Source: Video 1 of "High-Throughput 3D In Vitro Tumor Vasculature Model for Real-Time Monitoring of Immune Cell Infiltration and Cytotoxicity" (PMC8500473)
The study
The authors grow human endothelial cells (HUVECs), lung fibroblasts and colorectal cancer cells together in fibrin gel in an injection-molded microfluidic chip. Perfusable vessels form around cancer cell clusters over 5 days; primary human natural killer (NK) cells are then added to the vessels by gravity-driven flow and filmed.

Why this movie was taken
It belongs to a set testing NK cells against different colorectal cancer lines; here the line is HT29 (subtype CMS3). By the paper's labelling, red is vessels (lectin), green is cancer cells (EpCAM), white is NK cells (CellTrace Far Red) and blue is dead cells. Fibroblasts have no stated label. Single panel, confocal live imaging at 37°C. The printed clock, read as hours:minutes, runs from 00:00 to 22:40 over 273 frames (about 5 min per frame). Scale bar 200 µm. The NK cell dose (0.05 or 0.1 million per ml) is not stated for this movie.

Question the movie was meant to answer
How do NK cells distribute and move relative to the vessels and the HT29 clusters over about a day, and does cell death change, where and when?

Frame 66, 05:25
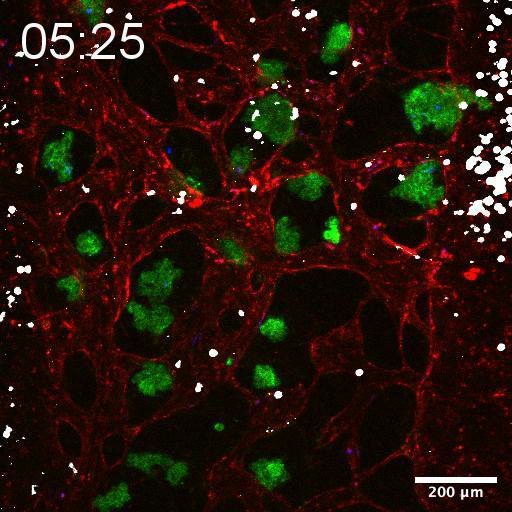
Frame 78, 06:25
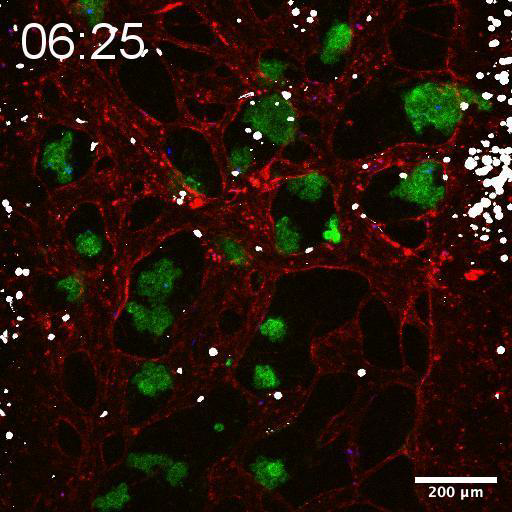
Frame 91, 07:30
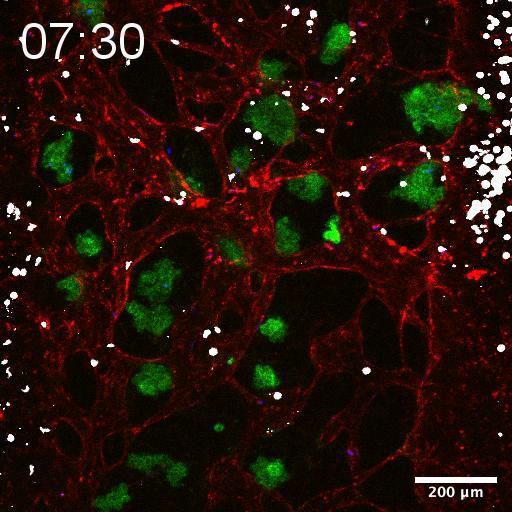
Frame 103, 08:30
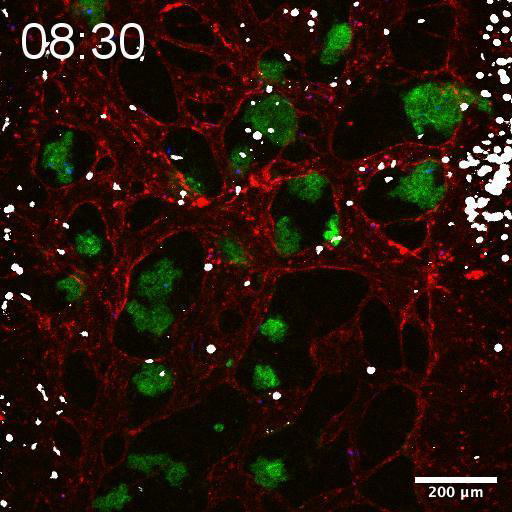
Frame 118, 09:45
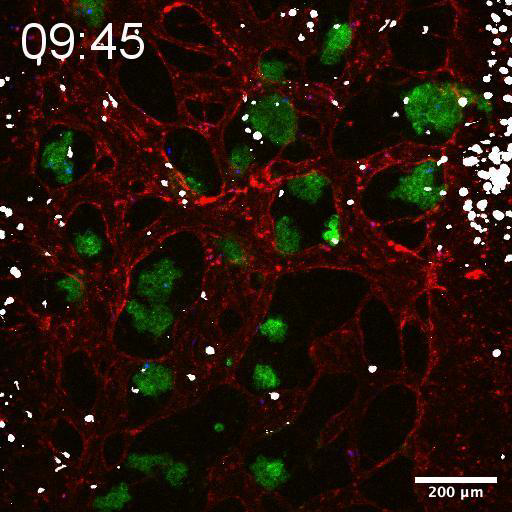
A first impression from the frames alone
The long-term NK resident on the upper-right tumor drifts slowly and smoothly while the tumor stays put. The notes call this cell fixed and doubt that one cell stayed for ten hours. Across the close-ups it stays large and round from 04:30. It holds place until about 08:30, then moves steadily toward the tumor's upper edge, roughly 50 to 60 µm by 20:00, and is still again to 22:40. The tumor's outline hardly shifts, and other NK cells come and go around it. A smooth path with no rounding-elongation cycles supports one cell kept for about 18 h. A pace of about 5 µm/h is far too slow for the crawling seen elsewhere, so passive transport by remodelling vessel or stroma, or an inert cell, seems likelier than a killing synapse. If so, a long apparent contact is really a cell carried past the tumor. Positions are read by eye from contact sheets.

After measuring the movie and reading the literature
One round immune cell creeps slowly along a tumor
One large, round, labelled NK cell stops at a tumor cluster about 4.5 hours into filming and then creeps roughly 58 µm along its edge over half a day; what drives it is unknown, but the surrounding tissue as a whole does not move with it.

Neither the cause of the motion nor the cell's viability could be tested: white saturates every display channel, and the film is a projection. What follows concerns one cell.

The observation holds. A large round white cell is found in all 219 frames from 04:30 to 22:40, at three thresholds. From about frame 103 it moves up the tumor's right edge, 58 µm by frame 240, then almost stops. The tumor body stays within a pixel, though its side arm shifts 2-3 pixels. The path is less even than described: runs of 9-16 µm/h alternate with pauses and a short backtrack. Small mobile cells touch it and leave. Its apparent size steps by about a third, so a single identity is likely rather than proven.

It was probably not always still. A blob of the same size came up the tumor edge in frames 52-55, up to 44 µm in one interval, by crawling, flow or settling.

Is it carried by tissue? Broadly, no. Local lectin texture moves 2-5 µm upward against 49 µm for the cell. The same matching recovered 44-51 µm (suitable windows) when the red image was artificially made to follow the cell. A pull by the thin strand above the cell remains open. That strand dims as the cell rises, but its brightest knot moves toward the cell.

Slow round cells are not special to this tumor. Of 35 other long-lived round tracks in three movies, 19 drift at least 25 µm. But only 4 reach 48 µm, two of them in SW48, none in LoVo, so this cell is in the upper tail. One SW48 cell drifts 117 µm in a still vessel without tumor contact, so slow creep needs neither a tumor nor moving tissue. Persistent motion (exponent 1.38) also leaves slow crawling possible.

A stable killing synapse is unlikely: the cell slides, and death dye around it does not rise. A blue spot does appear near its former place after frame 200, when it was about 39 µm or more away. Delayed death is not excluded.

The source text and Figures 1, 5 and 6 follow no single cells. Round NK cells in near-permanent arrest are known in collagen, and NK conjugation in microwells averages 29-65 minutes. What remains new is one long, slow passage beside a tumor. The practical lesson is modest: in projections, long apparent contact by a large round cell is weak evidence of target engagement.

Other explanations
1) Slow active crawling along the strand or tumor edge (18%). FOR: pause-and-run pace, a backtrack, MSD exponent 1.38. AGAINST: round, no resolved polarity.
2) Drawn by the thin lectin strand (15%). FOR: from about frame 115 it sits at the strand's lower tip, and the strand at y=80-104 dims from about 80-100 to 40-60 units while control regions fall at most about 10%. AGAINST: the upper junction moves 1-2 px, and the bright knot moves DOWN about 4 px (y 92 to 96, frames 95-125) while the cell moves up. The positive control did not test a strand-only pull. Broad carriage by vessel or stroma: 2%, failed the test above.
3) Serial replacement (6%). FOR: the area steps. AGAINST: continuous position in 219 of 219 frames. Stage drift is excluded: tumor body and far clusters 0-1 px.
4) Long killing or non-killing synapse (4%). AGAINST: it slides along a fixed tumor; SYTOX in a ring around it stays at 8-11 units. The same kind of readout detects a rise from about 10 to 25 at (455,108) after frame 200, near the cell's former site; the cell was then about 39 µm or more away, and other NK cells were on the tumor. Delayed death from its earlier contact is not excluded.

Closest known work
PMC6650390 (passages opened), the nearest: human NK cells in collagen; about 18% spend almost all their time in migration arrest, arrested cells are rounder, a few are immotile throughout. Same: round near-immobile NK subset beside motile ones. Left as new: an 18 h stay with about 58 µm creep past a vascularised tumor, n = 1.
PMC3945532 (passages opened): resting and IL-2-activated NK cells spend 89% and 71% of time in arrest; mean conjugation 29 and 65 min. Differs: 2D microwells, far shorter contact.
PMC8500473 (source, opened): same movie, no such analysis.
PMC4739727 (search opening only): fibroblasts reorganise fibrin gel within 24 h; no immune cells in the part read.

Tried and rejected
Stage drift: tumor body and far clusters 0-1 px. Duplicate frames: none, minimum mean difference 7.2. Threshold dependence: none. Lectin bleaching as the cause of strand dimming: control regions fall at most about 10%, one rises. Broad tissue carriage: failed, with a positive control. Pushing by neighbours: the fastest advance, frames 147-156, has no touching cell. Video_2 as a close-up of this field: no match, 0.37. My by-eye impression of a drifting cell in Video_2: withdrawn, track lost at frame 118. 'Ordinary for its class': narrowed, only 4 of 35 other round tracks drift as far.

